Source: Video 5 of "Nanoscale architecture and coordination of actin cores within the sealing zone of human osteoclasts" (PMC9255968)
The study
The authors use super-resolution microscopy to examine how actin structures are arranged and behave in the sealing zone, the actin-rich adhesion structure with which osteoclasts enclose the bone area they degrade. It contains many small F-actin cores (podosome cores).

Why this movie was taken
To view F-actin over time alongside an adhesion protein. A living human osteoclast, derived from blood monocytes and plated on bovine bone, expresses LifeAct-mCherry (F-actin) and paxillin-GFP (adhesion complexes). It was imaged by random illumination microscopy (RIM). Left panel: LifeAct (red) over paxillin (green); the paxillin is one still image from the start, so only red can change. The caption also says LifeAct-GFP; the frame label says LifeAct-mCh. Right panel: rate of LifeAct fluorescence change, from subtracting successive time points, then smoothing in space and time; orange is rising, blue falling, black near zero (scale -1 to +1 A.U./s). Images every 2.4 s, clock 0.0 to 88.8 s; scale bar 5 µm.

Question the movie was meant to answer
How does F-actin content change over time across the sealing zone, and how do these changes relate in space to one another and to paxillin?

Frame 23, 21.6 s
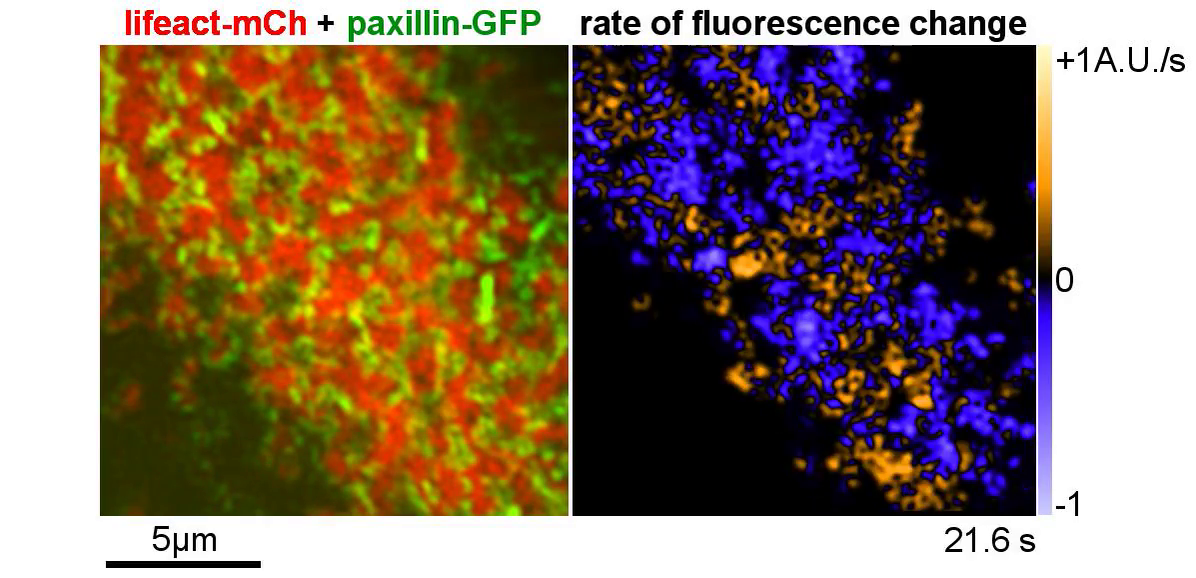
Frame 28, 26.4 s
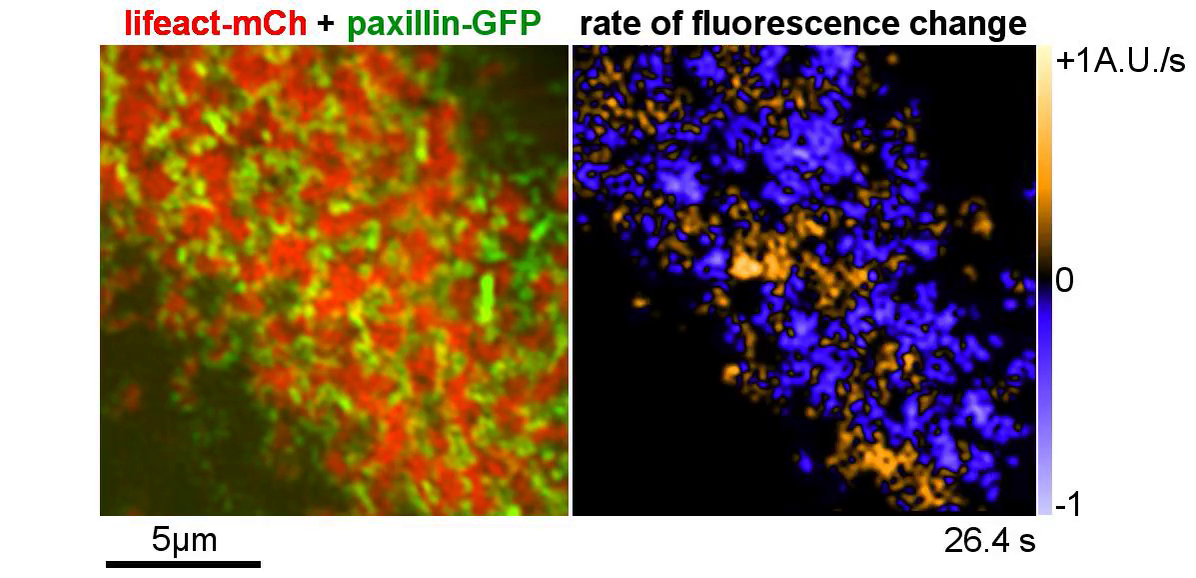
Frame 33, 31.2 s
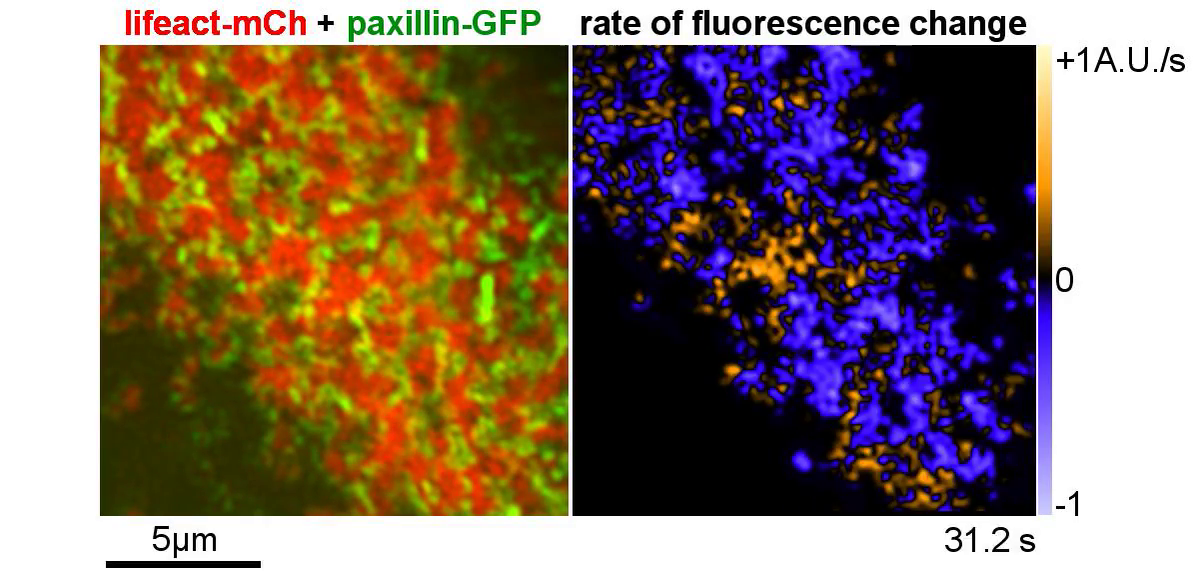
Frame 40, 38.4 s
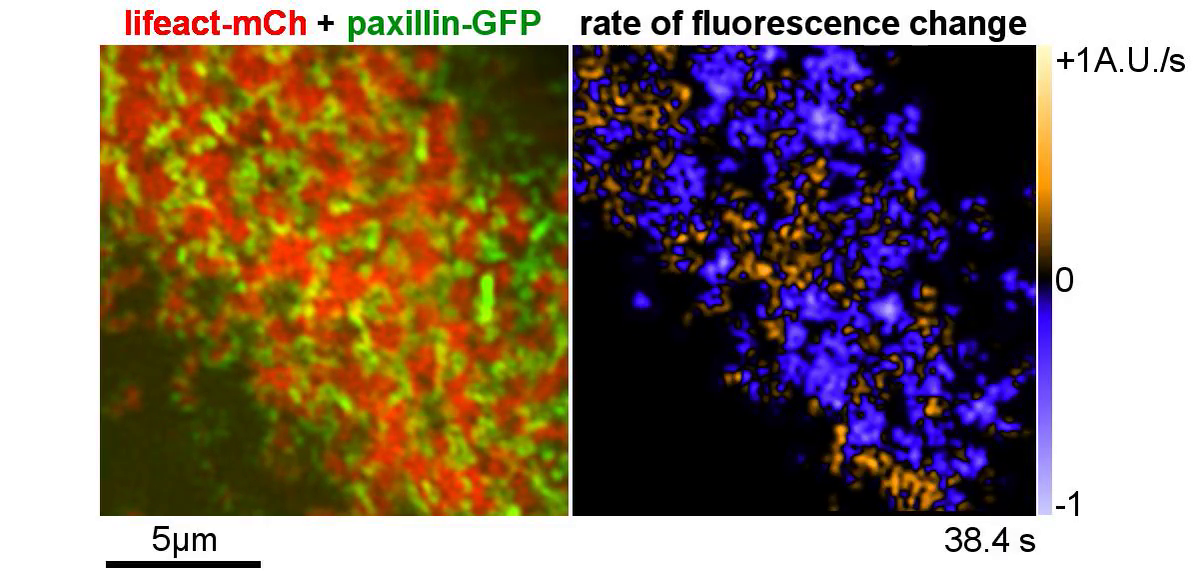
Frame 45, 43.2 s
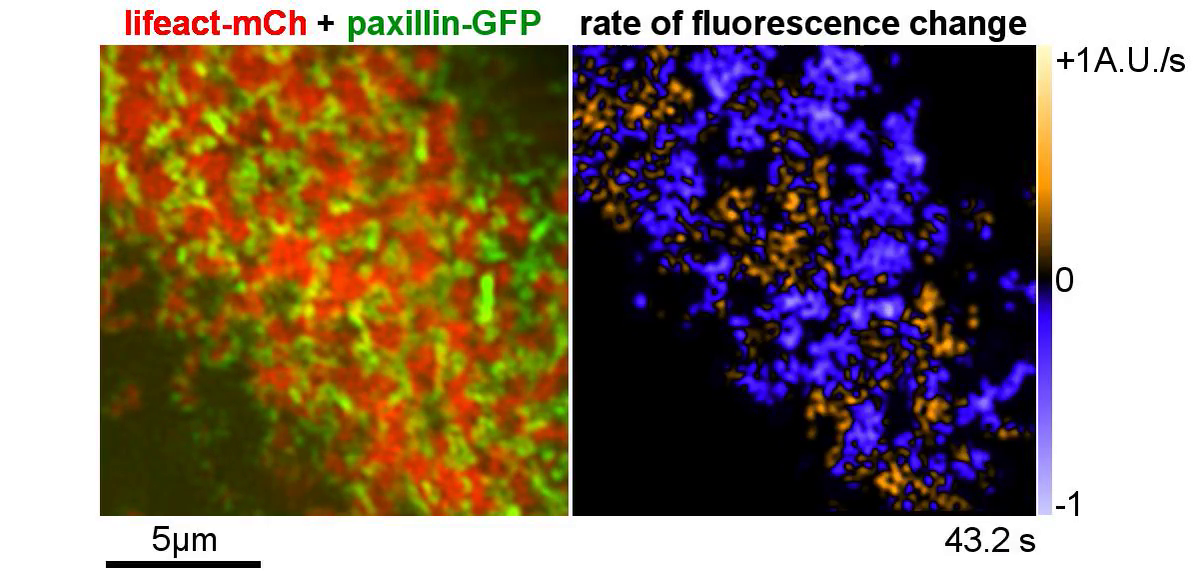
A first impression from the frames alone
A compact sink of F-actin loss persists for most of a minute and creeps sideways while its neighbours reverse. Seen: the loss spot that appears as the partner of the strong gain focus does not disappear with it. Loss can be found at nearly the same place in most sampled frames from about 17 s to about 67 s, expanding around 46-50 s and shifting by roughly half a micrometre. Neighbouring cores meanwhile gain, stall and gain again. That is longer than the roughly 20 s for which neighbourhoods usually keep direction. Inference: it could be a site of sustained severing or contraction, a slowly travelling disassembly front, or a supplier of actin to the adjacent gaining cores. Successive losses by different cores would look alike.

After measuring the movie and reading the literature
A receding actin edge, not a fixed sink
At one place in one bone-degrading cell, a small spot of actin signal loss lasts about a minute because the loss moves about one micrometre across a bright actin patch, each position losing signal in turn.

The loss spot is real, but the count is one event in one cell, and its cause is untested. The first reader described a compact sink that persists for most of a minute. The pixels show loss sweeping across one bright actin patch.

I reduced the 95 frames to 38 unique images; drift is at most 0.2 px. The loss minimum can be followed from 0 s to about 70 s and moves about 1.1 µm, roughly 1 µm/min, towards the actin-poor hole. It precedes the strong gain focus, so it did not appear as that focus's partner. Raw LifeAct falls in sequence along the path, with fastest loss from 4.8 s at one end to 52.8 s at the other. A kymograph shows a diagonal band, also in differences between non-overlapping reconstructions. The patch's left edge advances from 1.46 to 2.60 µm while its right edge stays near 2.9 µm, and strip intensity falls from 195 to 142. Actin recovers behind the edge.

Several measurements speak against anything exceptional. About a fifth of belt pixels lose for 48 s or more, and the paper's 100 s oscillation predicts loss phases of about 50 s. Long, straight travelling loss is 1 of 136 tracks here and 0 in six surrogates, but I set the cut-offs after seeing the event. Video 3 has one similar band, yet no more such tracks than its surrogates. In that band, bright columns stay in place and dim one after another, with gain following behind. That favours neighbouring cores oscillating with a phase lag. Only two core peaks lie near the path in the main movie, so lagged cores are my preferred cause at about 50 %; an active disassembly front is about 25 %. Contraction and a change of core height remain possible.

Feeding the neighbouring gain fits poorly: the gain is half complete at 24 s, the loss at 43 s, and their rates correlate at 0.20.

The path runs from a paxillin-rich border into a paxillin-poor interior. The paper's model has islets synchronous inside, so a sweep within one islet would be an exception, but I did not segment islets and paxillin is a single still.

The paper shows this cell at one time point and does not describe a moving edge in the passages read. Travelling actin waves in dendritic-cell podosome clusters are known (PMC5062568). What is left as new is one example resolved in a sealing zone on bone. A movie longer than two periods, with both channels over time and cofilin or myosin IIA, would separate the explanations.

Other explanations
1. Active disassembly front crossing the patch (severing). About 25 %. For: continuous one-sided edge, strip loses signal. Against: nothing specific to severing was imaged; recovery behind the edge also fits phase-lagged cores.

2. Lateral movement or contraction of the patch. About 10 %. For: the peak drifts 0.2-0.3 µm late, as the patch narrows. Against: right edge nearly fixed, patch shift <0.5 px, strip signal falls.

3. Focus or core-height change read as loss. About 10 %. Single plane, so not excluded; whole-field focus loss is unlikely because neighbours gain at the same time.

4. Supplier of actin to the adjacent gain focus. About 5 %; it could accompany any of the above. For: box totals of similar size (-50k and +66k grey units). Against: gain half done at 24 s and loss at 43 s, rate correlation 0.20. Other boxes also gained (+18k, +42k), so there is no closed balance.

5. Fixed long-lived sink: rejected, each position loses in turn. Though positions such as (138,218) do lose for about 60 s.

6. Unrelated brief losses, drift, display or smoothing: <5 % together. The reconstruction window plus 3-image average blurs about 14 s, well below 65 s.

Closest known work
Nearest: PMC5062568 (opened, passages). LifeAct and vinculin show travelling wave-like movements and directional flow through dendritic-cell podosome clusters, dependent on actin polymerisation and myosin. Same kind of event; differs in cell type, glass, whole-cluster scale and 15 s frames.

PMC9255968 (source, opened): same cell, slowly varying clusters and ~100 s oscillations, no moving edge described.

PMC10202956 (opened, passages): model and tests of diffusion-driven podosome waves; flow maps coloured up to 0.5 µm/min, same order as ~1 µm/min here. Dendritic cells.

PMC5979552 (opened, passages): review of sporadic, multidirectional actin flow in osteoclast podosome belts on glass; 3.3 µm/min in the zipper-like structure.

Left as new: one ~1 µm, ~65 s example resolved in a sealing zone on bone.

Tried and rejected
Drift or patch translation: not supported. Supply of the gain focus: timing does not fit. Persistence alone as novelty: not exceptional. Travelling loss as a general class: not established; 1 of 136 tracks here against 0 in 6 surrogates with post-hoc cut-offs, and no excess in Video 3. The surrogates keep the spectrum but not the mask or non-Gaussian shape, so they are a rough null. The first Video 3 pass used only 52 images; repeated on 68 groups. Paxillin is a single still, so its change with the edge cannot be tested; Video 4 has both channels over time but was not measured.

